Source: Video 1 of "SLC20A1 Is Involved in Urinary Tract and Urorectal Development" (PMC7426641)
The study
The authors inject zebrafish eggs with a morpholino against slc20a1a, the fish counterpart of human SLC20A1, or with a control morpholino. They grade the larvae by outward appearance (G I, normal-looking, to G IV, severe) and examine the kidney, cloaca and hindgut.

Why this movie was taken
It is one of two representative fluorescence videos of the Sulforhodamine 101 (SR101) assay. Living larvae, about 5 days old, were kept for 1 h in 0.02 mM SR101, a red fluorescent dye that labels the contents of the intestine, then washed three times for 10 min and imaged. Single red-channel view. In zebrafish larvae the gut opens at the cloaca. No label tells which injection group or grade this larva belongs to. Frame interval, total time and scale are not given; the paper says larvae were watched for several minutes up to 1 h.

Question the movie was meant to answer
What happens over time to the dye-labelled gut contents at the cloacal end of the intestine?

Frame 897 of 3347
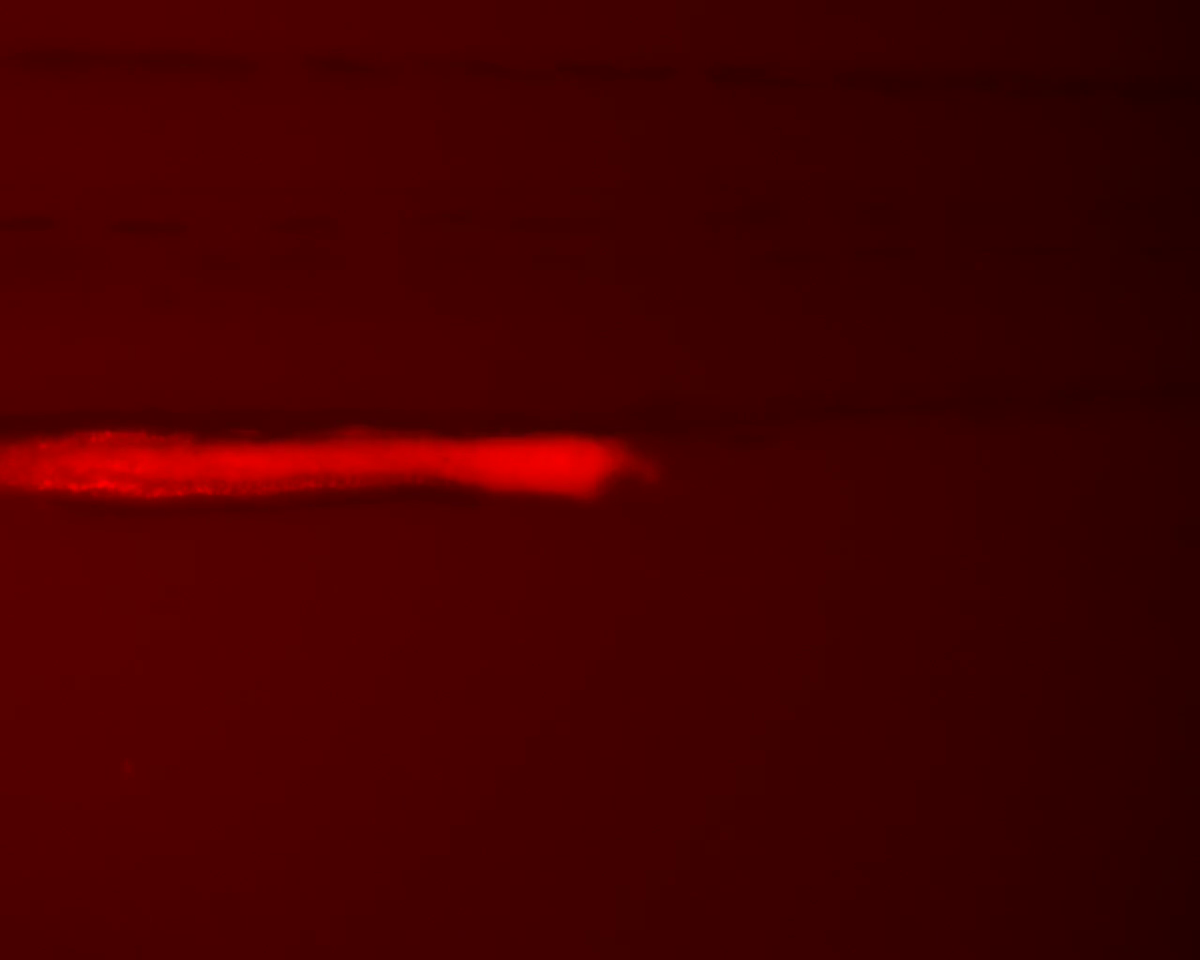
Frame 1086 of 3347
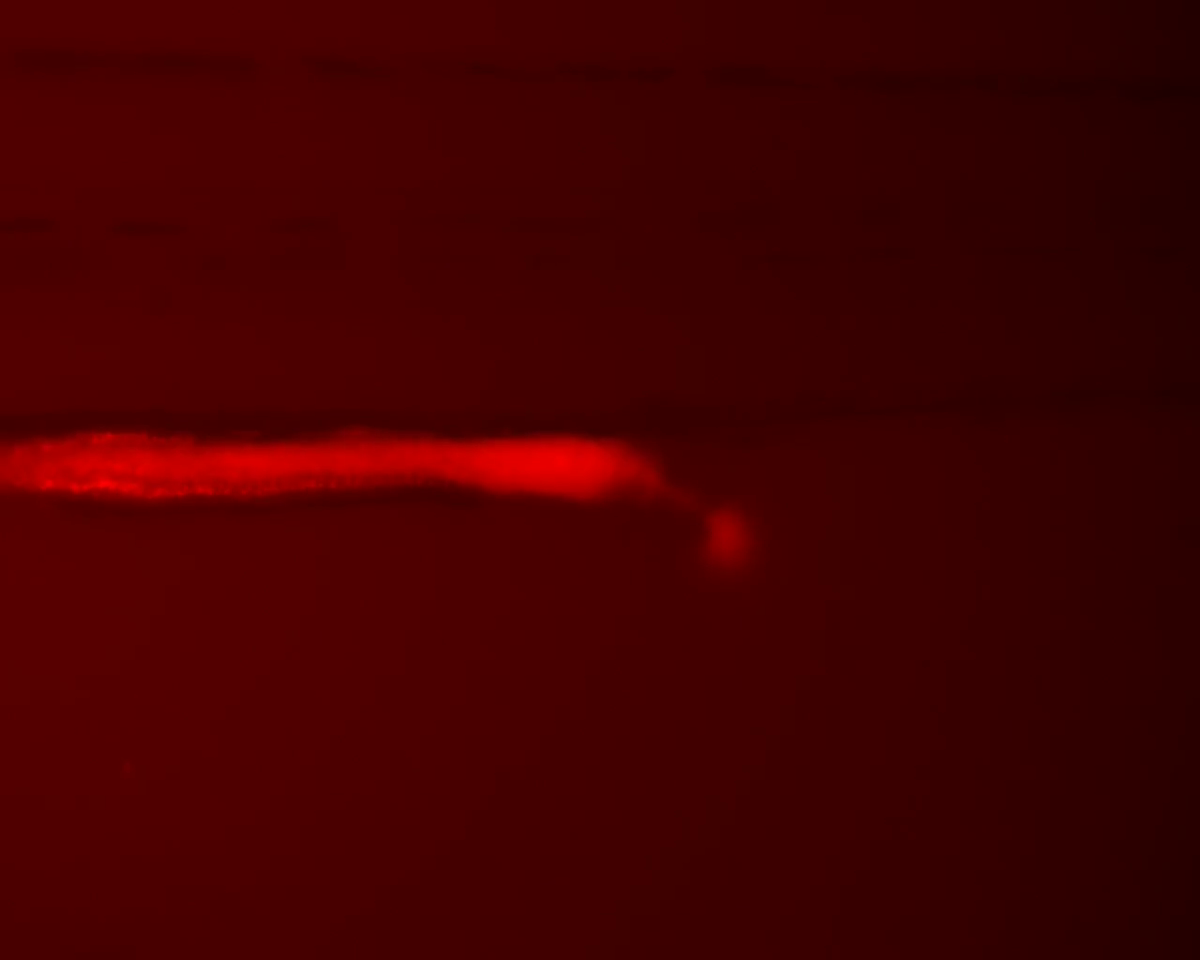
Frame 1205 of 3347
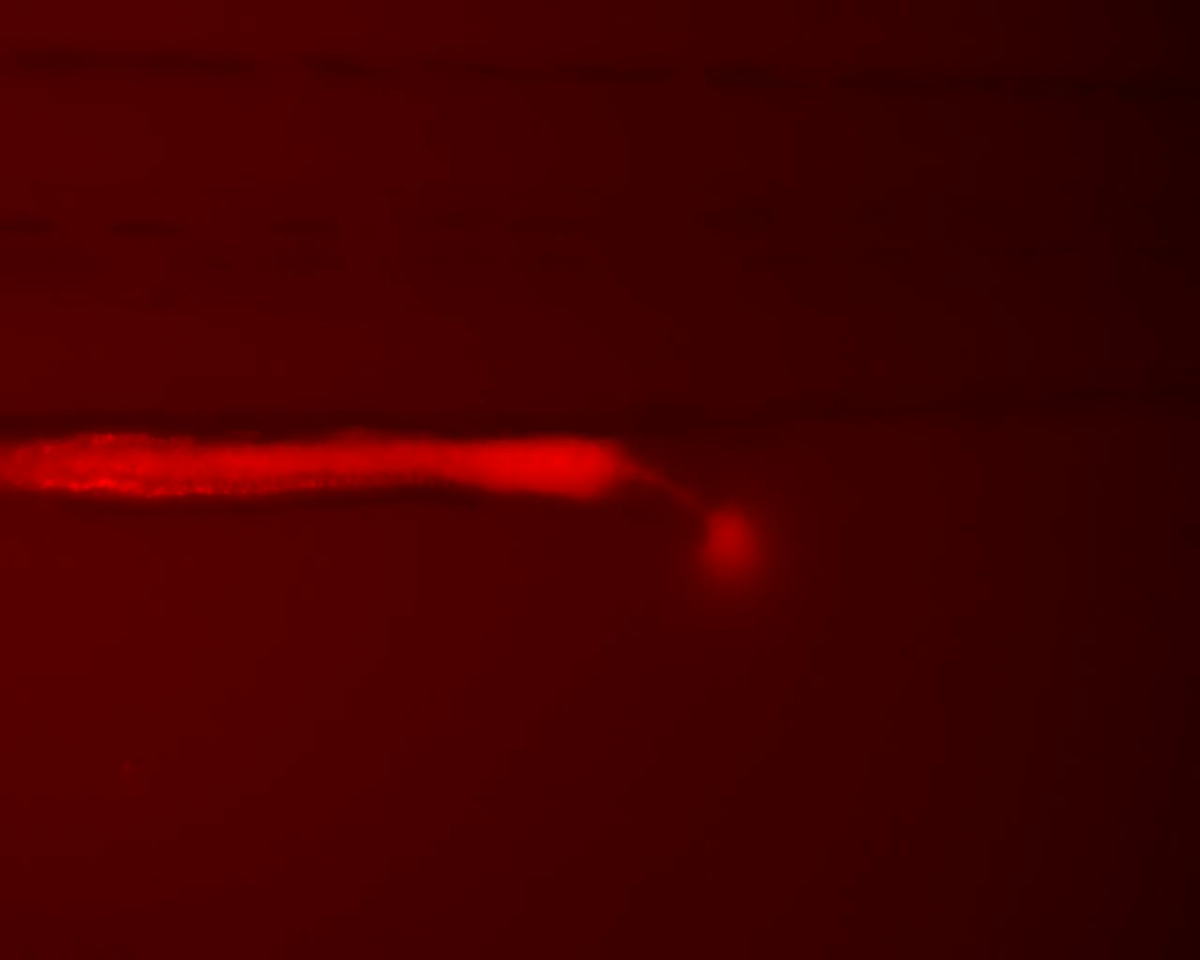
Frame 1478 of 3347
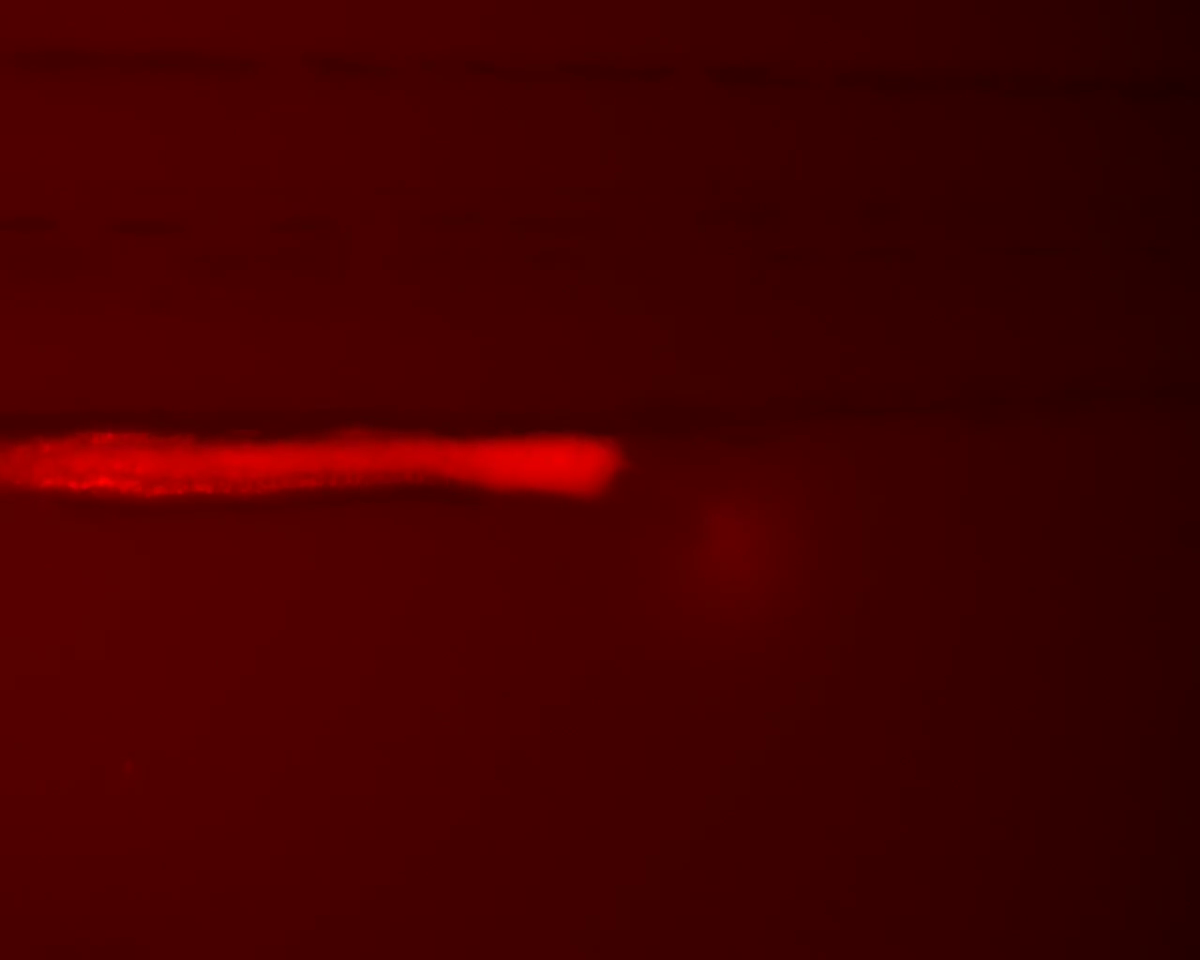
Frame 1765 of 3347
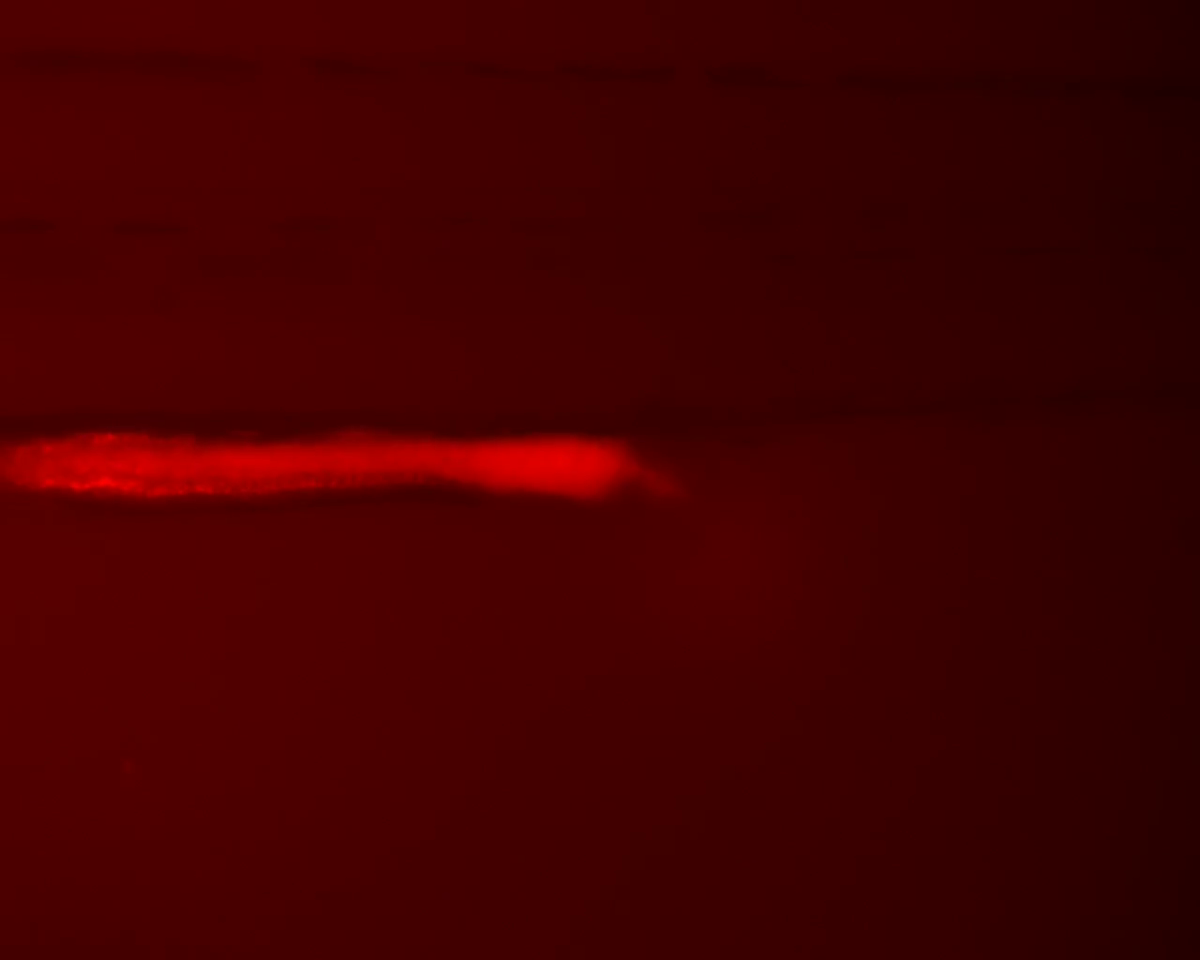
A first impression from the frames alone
The outlet behaves like two gates in series, an inner entrance and a separate outer opening. Seen: the canal fills and holds before any dye passes beyond it. A short strand is present at 861-957 and a thread with a distal spot only by 1052. A strand at 1721-1765 leads to a spot by 1898, with a dim neck between strand and spot at 1898-1913. A stub holds at 2773-2869 before a spot appears by 2964. The filling near 96-192 ends with no spot. Closure also varies: the first strand fades to a short point, while the second shortens from its outer end back to the column at 2104-2318. Inference: inner and outer circular muscle, or muscle plus a passive narrow slit, may be controlled separately, so filling and release are distinct decisions. The background treats the cloaca only as open or impaired. A single passive narrow passage filling under rising pressure remains possible.

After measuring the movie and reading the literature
Larval fish gut outlet fills before it releases
In one living young zebrafish, dye crept into the short end-canal of the gut before escaping through a narrow point at a fixed place in 3 of 3 releases, but nothing in the movie shows that two separately controlled gates are needed to explain this.

The tests that would settle this come first, because they cannot be run here: no muscle label, no pressure reading, and only one larva that releases. Whether the zebrafish gut has one exit or two separately controlled doors stays open.

The movie is most likely the paper's control larva. Supplement S8 describes a control excreting dye; the other movie, with a scale bar and no excretion, fits the severely affected larva of S9.

I plotted dye along the canal over time. In 3 of 3 releases dye enters the canal before any appears outside: about frames 841, 1711 and 2701, then 1009, 1819 and 2923. In 3 of 3 a dim neck sits at the same place, with the minimum within 5 px in 15 of 17 sampled frames. The body does not drift. The spot detaches and spreads, as free dye would.

The word "hold" is too strong. The front creeps or slows but does not stop, and before frame 1000 step-like updating, probably compression, exaggerates pauses. The supposed filling without release is already under way at frame 1 and may be the tail of a release.

Emptying does vary. In release 2, 1 of 3, the outer canal clears before the inner canal at s90 in 6 of 6 measurement settings. In release 1 the outermost end clears last or tied last in 6 of 6; in release 3 the middle goes first or ties. Middle-canal filling at first release also differs roughly 3.5- to 4-fold. These hint at tone at the vent.

Other measurements go against two gates. Inner-canal filling at first release is alike each time, 49-55 counts. Corrected for dimming, the opening filling is no fuller than release 2, so I withdraw my earlier claim that it was. In release 2 the column edge starts to recoil before the outer canal clears. A passive narrow slit could therefore do much of this.

The other movie cannot test release: its outlet never opens, though an upstream gap cycles twice.

Fig. 3D already shows a similar thread and flare, and Fig. 3E scores opening only as yes or no. The nearest paper, PMC8821699, shows local neural control of anal movement in older larvae. What remains new is a small dye record in one animal.

I favour a contracting hindgut feeding one tapering canal with a narrow, perhaps toned vent (about 55%), over a passive slit (25%) and two controlled gates (12%). Imaging circular muscle with dye in several controls would decide it.

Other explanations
(a) One passive narrow slit that opens at a filling level and drains when the column recoils: about 25%, raised after a check. For: creeping front 3 of 3, similar inner filling at release 3 of 3, recoil preceding outer clearing in release 2. Against: unequal middle-canal filling, different closing orders.
(b) Two separately controlled muscular gates (first reader): about 12%, lowered. For: outer-first emptying, 1 of 3; local neurons that stop anal movement in another study. Against: no muscle seen, no true hold, no failed filling that can be trusted, and the inner entrance can be the last hindgut contraction ring (terminal column width 18-44 px).
(c) Focus, curvature, overlying tissue or compression makes the neck: about 8%. Against: fixed 3 of 3 with stable framing. Compression very likely adds to the early hold.

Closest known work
PMC8821699 (opened by keyword) is nearest: larval zebrafish gut calcium imaging and optogenetics. Same: descending waves propel and expel a bolus; the anus moves at 7.7 +/- 1.5 cycles/min and lighting two neurons near it stops that movement, while weak gut movement runs at 1.14-1.7 cycles/min. Differs: 8 dpf for the anal experiment, no dye release. What is left here: a dye record of canal filling, a fixed neck and closing order in one 5 dpf larva.
PMC6155399 (opened by keyword): another gut dye excreted through the open cloaca at 4 dpf; no outlet kinetics in the passages read.
PMC10387350 (opened by keyword): intermittent bladder voiding in adult zebrafish; urinary.
PMC4244571 (abstract only): fly larvae contract hindgut then anal sphincter under separate motor neuron groups.
PMC8450359 (abstract only): human anal sphincter relaxation reflexes.

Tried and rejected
My own first claim that the opening filling was the most distended yet did not release: withdrawn after dimming correction. A true stationary hold: rejected. Drift as the cause of the neck: rejected. A clear plume before frame 1: undecided, the difference image is mostly contour bands. A first Video_2 plot used a wrong axis, replaced in a check. Video_2 as support for an inner gate: not counted; the gap is far upstream in a malformed gut. Ten searches of open titles and abstracts found no zebrafish paper on two-stage anal release, which is weak evidence of absence.

